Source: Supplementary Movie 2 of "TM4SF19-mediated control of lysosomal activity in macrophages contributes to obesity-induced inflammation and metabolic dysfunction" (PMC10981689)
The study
The authors study TM4SF19, a lysosomal membrane protein of macrophages, by deleting its gene in mice and examining fat tissue, macrophages and metabolism during high-fat feeding.

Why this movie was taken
It is part of the intravital imaging that compares macrophage behaviour around adipocytes in the two genotypes. Gonadal white fat of anaesthetised, warmed reporter mice, described as fed a high-fat diet for 8 weeks, was exposed and filmed by two-photon microscopy. Left panel: wild type (WT). Right panel: TM4SF19 global knockout (KO). Green is CX3CR1-GFP, a reporter of monocytes and macrophages. Red, labelled "Phagocytes", is false colour for a blue-fluorescent wheat germ agglutinin (WGA) injected into the blood; circulating phagocytes such as monocytes and neutrophils often engulf it, so some of them are partly labelled after entering the tissue. The printed clock (h:min:s) runs from 00:00:00 to 02:59:00; the methods give one-minute intervals. Scale bars 30 µm.

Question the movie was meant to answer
How do labelled macrophages and phagocytes behave around adipocytes over about three hours, and does this differ between WT and KO tissue?

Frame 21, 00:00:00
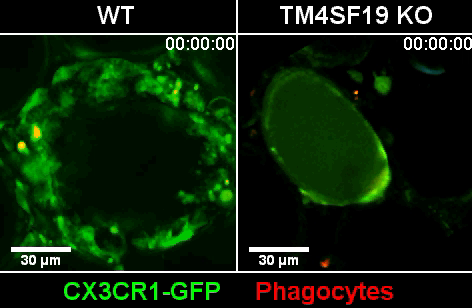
Macrophages in obese gonadal fat gather around dying or stressed adipocytes, forming crown-like structures. An adipocyte is mostly one huge lipid droplet, too big to engulf whole, so in other studies macrophages press against it, release lysosomal enzymes at the contact and take up the lipid piecemeal. TM4SF19 sits in the macrophage lysosome and is reported to restrain its acidification, so the movie asks whether losing it changes how these cells gather, move and clear.

In WT tissue a crown is already established: CX3CR1-GFP cells, some rounded and some stretched along the surface, pack several deep in places around an unlabelled, adipocyte-sized space about 60–70 µm across. Near its edge GFP cells also border a smaller round void, possibly a lipid remnant. A few WGA-bright bodies lie within or against the crown, consistent with phagocytes that took up WGA in blood, though one frame cannot show when they arrived.

In KO tissue an oval, adipocyte-sized body has a thin bright rim, thickened at one end, and few separate GFP cells nearby. The rim could be flattened macrophages or adipocyte cytoplasm; the faint, even interior signal suggests autofluorescence or altered lipid. WGA spots are sparse. One field per genotype cannot establish a genotype effect.

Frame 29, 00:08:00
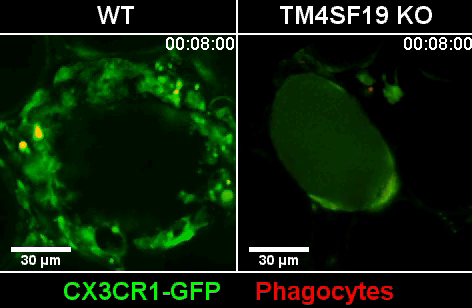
The WT crown holds its arrangement over these eight minutes: the GFP cells keep their neighbours, and the two brightest WGA-positive bodies stay lodged in its outer part. That suggests resident cells anchored at the adipocyte surface rather than rapid traffic. Digestion at the contacts could continue without visible movement, but this movie does not report it.

In KO tissue, a GFP cell beside the oval body changes from a compact, rounded outline to one with thin processes by about four minutes, and it still has them at eight. It is probably probing its surroundings by actin-driven extension, although a changed focal plane could also reveal processes already there. The cell and the oval body shift together by about 4 µm, so this is tissue drift, not migration. The body's upper rim fades within three minutes, more likely through the same drift than through macrophages leaving. WGA spots near the body disappear, and one is seen later beside the GFP cells; whether it is the same phagocyte is unclear.

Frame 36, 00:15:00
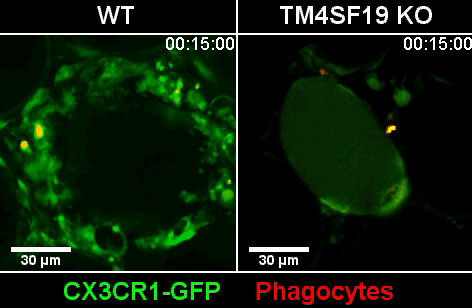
The WT crown mostly stays in place for another seven minutes: its cells keep their neighbours and both bright WGA-positive bodies keep their positions, which again fits cells anchored at the adipocyte surface. One part changes. A GFP-bright patch on the crown's inner face loses about a third of its signal while neighbouring parts lose about a tenth, so cells there may be withdrawing from the adipocyte or leaving the plane.

In KO tissue, WGA-positive material appears beside the oval body. It is barely detectable at 12 minutes, forms small spots at 13, and by 14 is a bright body a few micrometres across, staying near the same spot through 15. A phagocyte carrying WGA-loaded vesicles may have moved in from above or below; another WGA spot appears at the body's upper end at about the same time, so a shift in depth is also possible. GFP-channel overlap could mean a CX3CR1-GFP monocyte, bleed-through or autofluorescence. In the body's thickened end, a thin dark cleft first visible around 8–9 minutes widens gradually, as lipid droplets within a foamy cell might.

The GFP cell that had extended processes is rounder by 15 minutes, with only a faint one left. The cell and oval body again drift together, by about 5 µm.

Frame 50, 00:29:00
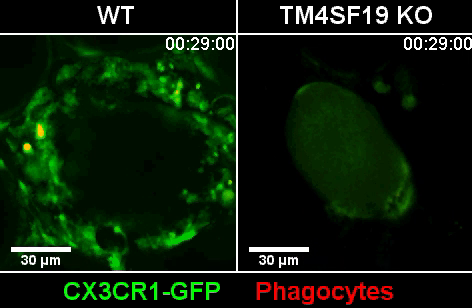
The WT crown still holds as an anchored assembly: most GFP cells keep their neighbours, and the two bright WGA-positive bodies remain embedded, shifting by only about 2 µm or less. Two parts change. The dimming patch on the crown's inner face is reduced to faint, mottled remnants by about 20 minutes. Just outside the small round void, where there were only specks, a GFP-bright body several micrometres across builds up from about 20 minutes, while part of the void's thin GFP border weakens slightly. Macrophages may be withdrawing from one contact and spreading at another, but a slow change of depth could produce all of this; the void itself is not visibly shrinking.

In KO tissue, both WGA-positive spots beside the oval body are lost or reduced to faint specks by 17 minutes. So brief an appearance suggests a phagocyte passing through the plane, or depth drift, rather than stable attachment. Drift gains weight because the nearby GFP cells also dim as everything shifts about 5 µm. The body's thickened end divides into several dark pockets from about 16 minutes, possibly small lipid droplets in a foamy macrophage or in adipocyte cytoplasm.

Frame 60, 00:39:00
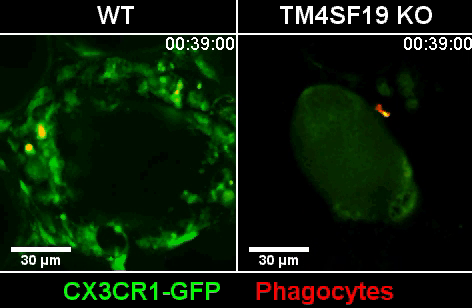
A WGA-positive phagocyte appears to be crawling through the KO tissue. It appears beyond the GFP cells at 32 minutes, passes alongside them at 34 and 36, nearly fades at 37, and lies against the oval body's flank by 39. If this is one cell, it covers about 50 µm in seven minutes, roughly 7 µm/min, in the range reported for neutrophils crossing infected connective tissue (PMC2645696). The GFP cells barely shift meanwhile, so tissue drift cannot explain this path. Its changing, often elongated outline suits amoeboid, actin-driven movement by a neutrophil or monocyte, in the tissue or along an unseen capillary wall. GFP-channel overlap does not settle its identity. A smaller WGA spot stays at the oval body's upper end from 32 to 38 minutes, then is lost, so pausing or a depth change is possible.

On the flank next to the body's thickened end, a GFP strip brightens sharply at 36–37 minutes, changes outline and then dims partly. A macrophage may be flattening along this surface, though it could also be moving through the focal plane.

The WT crown and its WGA-positive bodies stay anchored, and the GFP-bright body outside the small void persists.

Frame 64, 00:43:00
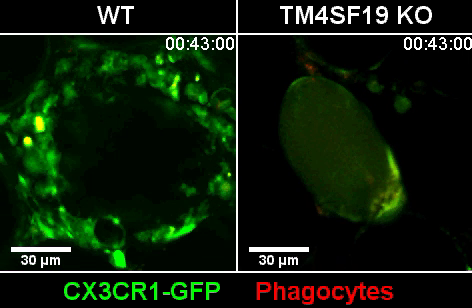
In KO tissue, WGA-positive phagocytes gather at two parts of the oval body. At its upper end, WGA signal is absent or faint at 40 and 41 minutes, appears at 42 and becomes an elongated patch by 43, beside a thin GFP-positive strand bordering a dark, possibly adipocyte-filled space. A fainter WGA body appears over the even interior at 41 and lies closer to the thickened end at 42 and 43, moving about 6 µm relative to the body, near 3 µm/min. It is probably a phagocyte crawling over the surface toward the GFP cells there, although a path through the interior cannot be excluded. Another WGA spot on the lower flank brightens around 41 to 42, then weakens.

The earlier crawling phagocyte is gone at 40, but its fate is unknown: the body jumps about 8 µm and its whole interior gains WGA-channel signal in that minute, suggesting refocusing or changed settings rather than WGA uptake. Its thickened end still has dark pockets.

The WT crown stays anchored through 42, with only slow changes. At 43 it shifts together by about 3–4 µm, with cells keeping their neighbours; its WGA-positive bodies change channel balance simultaneously, which is probably not biological.

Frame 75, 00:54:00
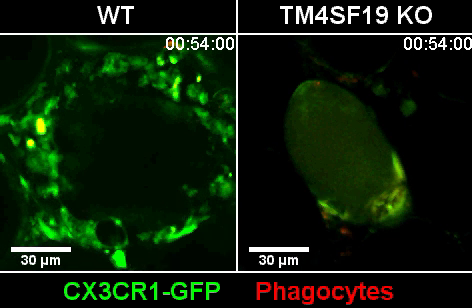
In KO tissue, GFP-positive macrophages appear to spread on two sides of the oval body. On the far flank, opposite the thickened end, a faint GFP signal grows from about 45 minutes into a bright strip some 15 µm long, while a WGA-positive spot stays beside it throughout. At the thickened end, the pocketed GFP zone extends about 4 µm further over the even interior by 54, and the WGA body that was approaching reaches its edge by 45. Such spreading would widen contact for local digestion, though a slow change of depth could also reveal cells already there.

Other phagocytes keep moving. One WGA-positive body appears at the opposite flank at 47 minutes and travels about 10 µm, at 3–4 µm/min, to lie beside a rounded GFP cell at 50. Only a faint speck remains nearby at 52, so any contact was brief. The elongated patch at the upper end has dispersed by 47.

The WT crown stays anchored, but at 44–46 a WGA-positive body occupies a rounded, thinly GFP-rimmed compartment about 14 µm across at the crown's outer edge. It moves outward from 46 and is nearly gone from the field by 48, so mobile phagocytes are not unique to KO tissue.

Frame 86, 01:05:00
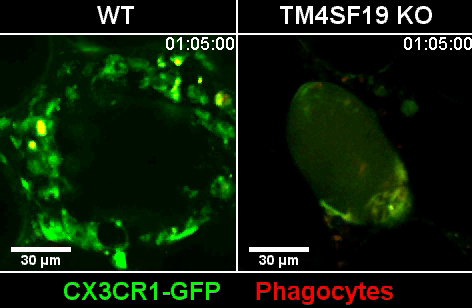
A WGA-positive phagocyte appears to settle at the outer edge of the WT crown, in the same rounded, GFP-rimmed compartment that an earlier WGA body visited and left. Only shreds of GFP signal lie inside the rim at 54–57 minutes; WGA and GFP signals fill it faintly at 58 and strongly by 60, then stay through 65 as the GFP signal keeps rising. Holding position for five minutes contrasts with the passing phagocytes seen earlier and suggests docking, though a cell rising into focus would look similar. The increasing overlap suits a CX3CR1-GFP monocyte carrying WGA vesicles, or a phagocyte lying with a macrophage. The compartment could be a small lipid remnant, a small adipocyte or a vessel seen end-on. The rest of the crown stays anchored.

In KO tissue, the GFP strip on the far flank persists and sharpens, with WGA spots still beside it, which supports a macrophage flattened there. The opposite strip, next to the thickened end, dims at 60, returns at 63–64 and dims again, so it more likely reflects changing depth than repeated spreading. WGA signal gathers briefly near the rounded GFP cell at 58, then mostly disperses. A new WGA spot over the oval body at 65 could lie on its surface, and does not show entry.

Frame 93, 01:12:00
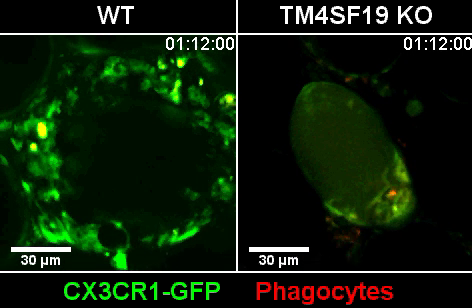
A WGA-positive phagocyte is probably crawling over the KO oval body and joining its thickened end. The spot seen over the body at 65 minutes heads steadily that way, is drawn out at 67 and 71, and is brighter and more compact by 72. Relative to the drifting body it is displaced by about 17–20 µm, moving at about 5 µm/min at first and 2–3 µm/min near the thickened end. A changing outline and directed path suit amoeboid movement, probably across the surface: crossing a lipid interior would be hard, though the imaging plane does not exclude it. Attraction by stressed adipocytes or resident macrophages is a guess.

As it arrives, at 71–72 minutes, a thin GFP strand separates from the flank strip and arches about 5 µm into the even interior, with a darker gap behind it. A macrophage may be pushing a thin process inward along the lipid surface. WGA-positive material persists beside the GFP strip on the far flank.

In WT, the docked cell's signal draws to one side of its rounded compartment from 67 minutes, exposing the thin rim again by 70, so it is probably shifting or changing shape inside that space. The rest of the crown stays anchored.

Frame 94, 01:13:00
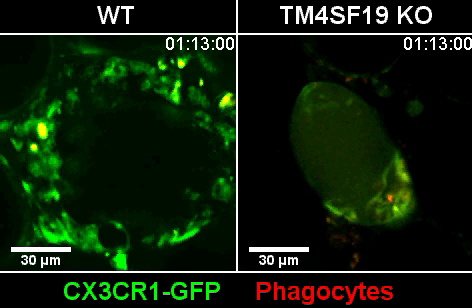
In KO tissue, the WGA-positive phagocyte that reached the oval body's thickened end is probably still crawling. Its brightest part moves about 3 µm further in within a minute while the body barely shifts, in line with its earlier 2–3 µm/min, so it has not clearly docked. It also looks smaller and more compact, which could mean that it has pulled in extensions or is partly leaving the focal plane. Beside it, the GFP-positive strand and the dark pocket behind it stand out more sharply. This fits a macrophage or adipocyte cytoplasm surrounding lipid, but faint arcs appearing at the opposite end point to a slight depth change too.

Outside the far flank, the WGA cluster thins as a spot brightens about 12 µm away. A faint trace was already there, so departure of a phagocyte is unproven. The flattened GFP strip stays.

In WT, the docked cell is bright, compact and somewhat elongated, filling more of its compartment again while its neighbours stay anchored.

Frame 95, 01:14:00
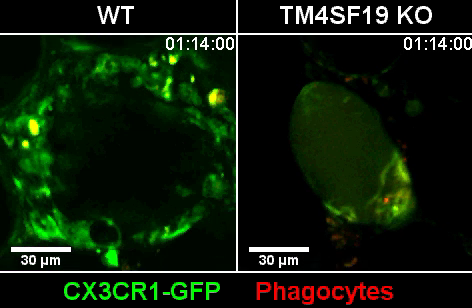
The WT crown moves as one unit, so its macrophages remain anchored to one another around the adipocyte. The GFP cells, small void and WGA-positive bodies all shift about 4–5 µm together, which is tissue or stage movement rather than migration. The docked outer-crown cell is carried further into view and looks rounded, roughly 8 µm across, with WGA signal stronger along its outer side. This fits a compact phagocyte with WGA-loaded vesicles on one side, or two overlapping cells.

In KO tissue, the WGA-positive phagocyte in the thickened end has probably slowed. Its bright spot moves only about 2 µm, little more than the nearby GFP strands, and dims; it may be settling or leaving focus. The arcs at the opposite end fade, so depth is still varying. Outside the far flank, the separate WGA body changes from upright to curved and sideways within about 3 µm, suggesting a phagocyte changing shape or turning. The flattened GFP strip persists.

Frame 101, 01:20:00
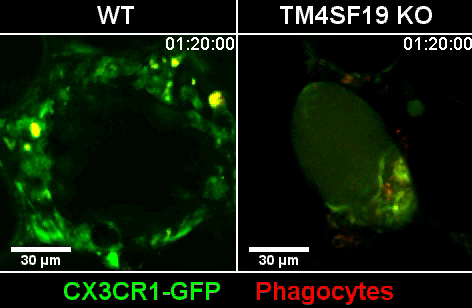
In KO tissue, a GFP-bounded pocket widens into the oval body. The strand that lifted from the flank moves another 5–6 µm into the even interior between 74 and 80 minutes, while the bright cell behind it stays on the flank and the body's outline holds. A macrophage process advancing along or into the lipid would look like this, though a slowly changing depth could contribute. On the far flank, the flat GFP strip breaks up as thin GFP loops arch over small pockets at 77–79, and a more diffuse band then reaches toward the thickened end.

The WGA-positive phagocyte now appears to have settled behind the strand. For six minutes its signal stays there instead of continuing at 2–3 µm/min, and the single spot becomes a small cluster stretching about 7 µm. A cell spreading and redistributing its WGA-loaded vesicles would look like this, but a second phagocyte or passage of material to a resident macrophage are also possible. The separate WGA body outside is gone by 75 minutes, and the outer cluster thins. A WGA patch gathers again at the upper end from 79.

The WT crown stays anchored; its docked outer cell remains compact and in place, while the small void's border on the adipocyte side fades.

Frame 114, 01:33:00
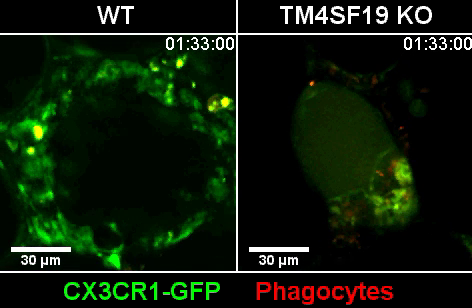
In KO tissue, macrophages and WGA-positive phagocytes probably spread over or press into the oval body on two fronts. On the far flank, the GFP strip gives way to a mottled zone of GFP, WGA material and dark pockets, whose thin GFP border now lies roughly 8 µm further into the formerly even interior. In the thickened end, the strand rounds into an arc enclosing a larger pocket, where WGA spots keep changing position. The mottled zone now covers about a third of the body's profile while the outline holds. Foamy cells could look like this; the nearby rounded GFP cell dims, so depth may contribute, and lipid loss is not shown.

A second WGA body crosses the interior toward this pocket: faint at 85 minutes, clear at 86, at the GFP border at 87 and probably inside by 88. Repeating the earlier route suggests that phagocytes are drawn to this end. Another WGA spot becomes compact at the body's upper tip by 88 and stays through 93.

In WT, the docked cell divides its bright signal into lobes, then widens to about 12 µm as dimmer, mottled signal refills the rest of its compartment. It may be redistributing vesicles, or a second phagocyte has joined. The rest of the crown stays anchored, though part of the small void's GFP border is lost, so slow refocusing remains possible.

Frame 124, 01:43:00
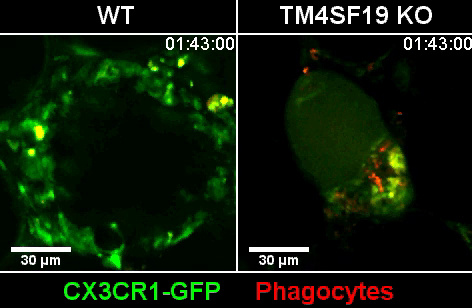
In KO tissue, WGA-positive phagocytes are active both outside and inside the oval body's cell-rich end. Outside, one probably crawls quickly along the flank: it appears near the upper GFP cells at 98 minutes, passes beside one as an elongated body at 100, and lies lower and more compact at 101. If this is one cell, it covers 30–35 µm in three minutes, near 11 µm/min, while the oval body barely shifts. That speed suits a neutrophil or monocyte moving in an amoeboid way or along an unseen vessel.

Inside, WGA clusters brighten in the pocket at 102 and 103, and could include that phagocyte. The whole view jumps about 6 µm at 102, so a new depth may expose cells already there, yet both rounded GFP borders are still present after the jump. Only in the next minute, with the body almost still, does the pocket's border break up around the WGA clusters while the lower border flattens. The cells enclosed by the two borders may be joining.

In WT, the docked cell's dimmer part brightens into a lobed cluster about 13 µm across, consistent with spreading, vesicle redistribution or a second phagocyte. Its neighbours stay anchored.

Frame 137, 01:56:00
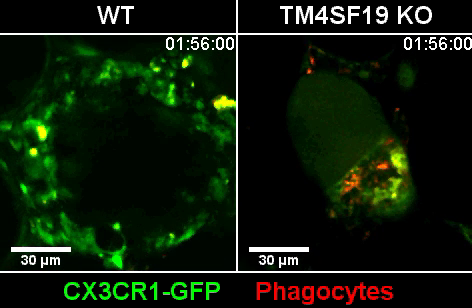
In KO tissue, the two GFP-bordered zones merge and the even interior between them is lost. The arcs seen at 101–102 minutes join by 105–108, and a nearly straight, thin GFP border 35–40 µm long sharpens by 110 and persists. In the middle and lower part it lies 6–10 µm further into the interior than at 103, while its upper part hardly moves and the body's outline holds. The mottled zone now covers nearly 40% of the profile. Macrophages may be advancing into or over the lipid as one front; some refocusing is suggested by the fading upper arcs, and removal of lipid is not shown.

WGA-positive phagocytes are probably crawling behind this front. From 103 to 112 minutes a WGA cluster moves about 12 µm toward the far flank, roughly 1–2 µm/min, while the neighbouring GFP-bright cells barely shift. It forms a partial ring around a dark pocket 7–9 µm across at 105–107, stretches along the border at 112, then gathers again. Vesicles around an unlabelled nucleus or lipid droplet could explain the ring, although several cells may be involved. A second WGA patch strengthens beside the GFP-bright cells by 116.

The WT crown stays anchored; its docked cell becomes brighter and flatter in outline, partly cut by the field edge.

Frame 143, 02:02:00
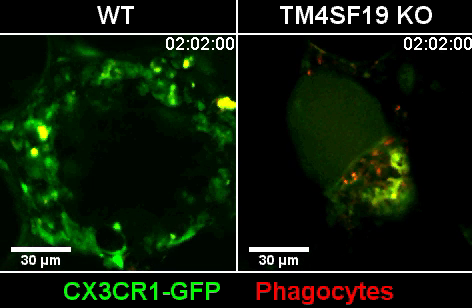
The WGA-positive phagocytes in the KO oval body's thickened end have stopped advancing and are probably redistributing their contents or spreading locally. The cluster on the even interior's border stays near the same place for six minutes but breaks from a dense patch into separate small spots, while the larger spot beside the GFP-bright cells shrinks from about 119 minutes. Dispersing WGA-loaded vesicles, a phagocyte pulling apart from others, or cells leaving the plane could explain this. The rounded GFP cell outside dims at 121–122 minutes, so depth contributes, though the fragmentation starts earlier and the thin GFP border remains sharp. WGA loss cannot be read as degradation.

One GFP-bright cell opens into a ring around a dark pocket 3–4 µm wide, possibly a lipid droplet or vacuole within a foamy macrophage. Another WGA-positive body sits at the lower field edge from 119 to 121 minutes, then is gone, consistent with a passing phagocyte.

The WT crown and its docked outer cell stay anchored.

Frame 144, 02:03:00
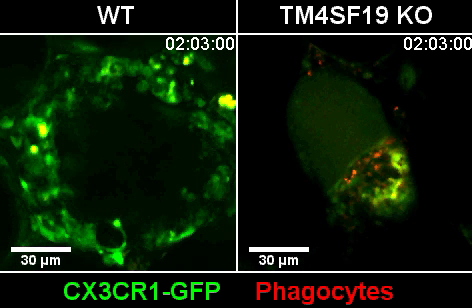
The WT crown remains anchored, and the thin GFP border on the small void's outer side persists. It already ran from the GFP spot on the adipocyte side to the bright body outside before this minute; it now looks brighter, but the whole view shifts about 1 µm and other crown cells gain sharpness together, so this is probably a small depth change rather than a macrophage newly wrapping the void. The border facing the adipocyte stays faint, so the void is not enclosed in this plane. The void stays about 15–17 µm across, and no lipid loss is visible.

In KO tissue, the WGA spots in the thickened end still lie along the interior's border and rearrange by only about 2 µm, consistent with vesicles or small phagocytes shifting locally. The GFP-bright cell still holds its small dark pocket, slightly less open than a minute ago, as the rounded cell outside brightens again. Persistence across two minutes favours a real inclusion, with its apparent size depending on depth.

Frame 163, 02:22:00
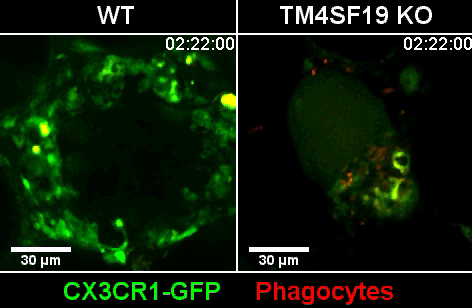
In KO tissue, a CX3CR1-GFP macrophage in the thickened end appears to hold a rounded, unlabelled inclusion, probably a lipid droplet or vacuole, though its nucleus could also be excluded. GFP-bright cytoplasm surrounds a dark pocket that widens to about 4–5 µm and stays from 126 minutes through 142, while the rounded cell outside repeatedly dims and returns. That persistence through changing focus supports a real inclusion. Arcs in the cell below suggest similar compartments, but do not show lipid uptake.

Beside the ring, separate WGA spots merge into a broader, dimmer patch, consistent with phagocytes spreading or dispersing vesicles; the cluster nearer the far flank stays compact. The GFP border against the interior breaks up, from retraction or changing depth, and advances little. Outside, brief WGA bodies suggest phagocytes still passing.

The WT crown stays anchored. On its inner face, a rounded GFP cell about 15 µm across, mottled with many small dark pockets, becomes distinct and stays so through 142. It resembles a foamy, lipid-loaded macrophage bulging against the adipocyte; it was faintly visible before, so focus contributes. The small void keeps its process on the outer side and its contact with the dense crown.

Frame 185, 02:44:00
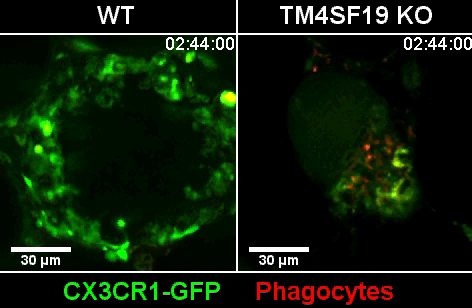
In KO tissue, macrophages and WGA-positive phagocytes probably spread from the thickened end over the oval body. The broad WGA patch breaks into many small spots along the interior's border by 153 minutes. From about 157 minutes, faint mottled GFP signal reaches roughly 10 µm further up the flank while the body's outline stays put. This could bring more cells into contact with the surface, but the dimming rounded cell outside suggests a depth change contributes, and lipid removal is not shown. The GFP ring opens to a C-shape by about 153 minutes and stays that way, so its inclusion may now be only partly enclosed, or cut at another level. An elongated WGA-positive body lies outside the flank from 153 to 160 minutes, then weakens, consistent with a phagocyte pausing.

In WT, the thin process around the small void is largely lost by 164 minutes, leaving its GFP spot isolated: retraction or loss of focus. The crown otherwise stays anchored. Its WGA signals weaken together, so this is more likely optical than degradation.

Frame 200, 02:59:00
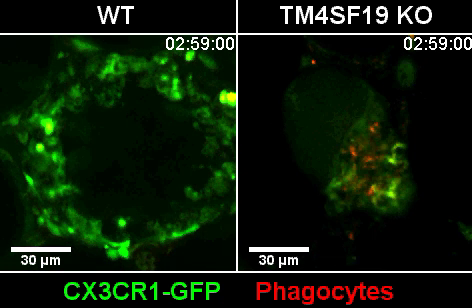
In KO tissue, the cell-rich zone advances again over the oval body. Between 164 and 179 minutes its whole border moves a further 5–7 µm into the even interior and sharpens into a thin GFP line by 176–179, while the body's outline holds. Macrophages are probably spreading over or into the lipid as a front, although depth still varies as the rounded cell outside dims and returns. Behind the border, WGA spots blur into a faint mesh by 169, then gather into compact clusters by 176–179, consistent with phagocytes or their vesicles regrouping. The C-shaped GFP cell becomes ragged, so its inclusion's fate is unclear. Below the thickened end, a WGA-positive body comes closer from 174 minutes, covering about 14 µm between 176 and 179, probably an incoming phagocyte.

The WT crown stays anchored; its docked outer cell becomes two-lobed again, through reshaping or two adjoining cells.

Over three hours, WT macrophages mostly hold a stable crown, while in KO phagocytes pass and accumulate and the mottled zone grows to about half of the body's profile. Different structures in single fields cannot attribute this to TM4SF19, and a smaller even area in one plane does not show that lipid was digested.

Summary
In obese fat, macrophages surround dead or dying adipocytes and digest them at acidic contact compartments (PMC4878183). In WT, a crown of CX3CR1-GFP cells is present at 00:00 and stays anchored around an adipocyte-sized space for three hours, with local changes: a patch on its inner face fades by 00:20, the GFP border of a small void is partly lost, and a mottled, foamy-looking cell becomes distinct after 02:03. At its outer edge, one WGA-positive body visits a small GFP-rimmed compartment and leaves (00:43–00:48); another settles there from about 00:58 and remains, changing shape.

In KO, an evenly glowing oval body, about 85 by 50 µm among dark neighbours, begins with a GFP-bright crescent at one end. Some WGA-positive phagocytes pass along it (00:32–00:39, 01:38–01:41); others cross it toward the crescent (00:41–00:45, 01:05–01:12, 01:26–01:28). From about 01:11 a GFP border lifts into the even interior, merges with a second front from the far flank at 01:43–01:48, and advances again after about 02:37. The cell-rich share of the profile, including the original rim, grows from about 15% to a quarter at 01:12, nearly 40% at 01:56 and just over half by 02:59, while the outline holds. Invasion or engulfment is plausible; changing depth could contribute.

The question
The movie answers this partly. WT cells mostly hold position (compare 00:00, 01:14 and 02:59) and one phagocyte docks, while KO phagocytes pass, crawl and accumulate behind an advancing border (01:14, 01:48, 02:59). The movie's published caption reads this as phagocytosis of an adipocyte. Whether TM4SF19 causes the difference is not answered: each genotype has one field, and the structures differ from the start, a dense crown around a dark space versus a sparsely surrounded, glowing body. Sudden view and signal changes (KO 00:40 and 01:42; WT 00:43, 01:14 and 02:03) mean that WGA amounts cannot be compared across them. Neither panel measures acidification, digestion or lipid volume.

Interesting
1. The upper part of the KO border travels roughly 30 µm from about 01:10 to 02:59, averaging 0.3 µm/min, with a near pause from about 01:28 to 02:05. In explants, lipid bodies above about 25 µm were usually ringed rather than engulfed, and fragmentation took days (PMC8179930), so cells may be covering or invading this body faster than they digest it. Confidence is moderate for the expansion, low for lipid removal. Time-lapse z-stacks with a neutral-lipid dye and perilipin staining would separate clearance from a tilted optical cut.

2. A GFP-bright KO cell holds a dark pocket that opens at about 02:01, is 4–5 µm wide from 02:06 to 02:22, then looks C-shaped by 02:33. It could be a droplet, a vacuole or its nucleus. Confidence is moderate for the inclusion, low for its identity. Lipid, nuclear and lysosomal pH dyes would decide.

3. Passing phagocytes move at 7–11 µm/min, similar to neutrophils in infected tissue (median about 8 µm/min, PMC2645696), but slow to 1–3 µm/min in the KO body's cell-rich end, which several seem to approach over the body. Contact or a chemical attractant may retain them, or they may be different cell types. Confidence is low to moderate. Ly6G and CCR2 reporters, with 3D tracking in several mice, would test this.

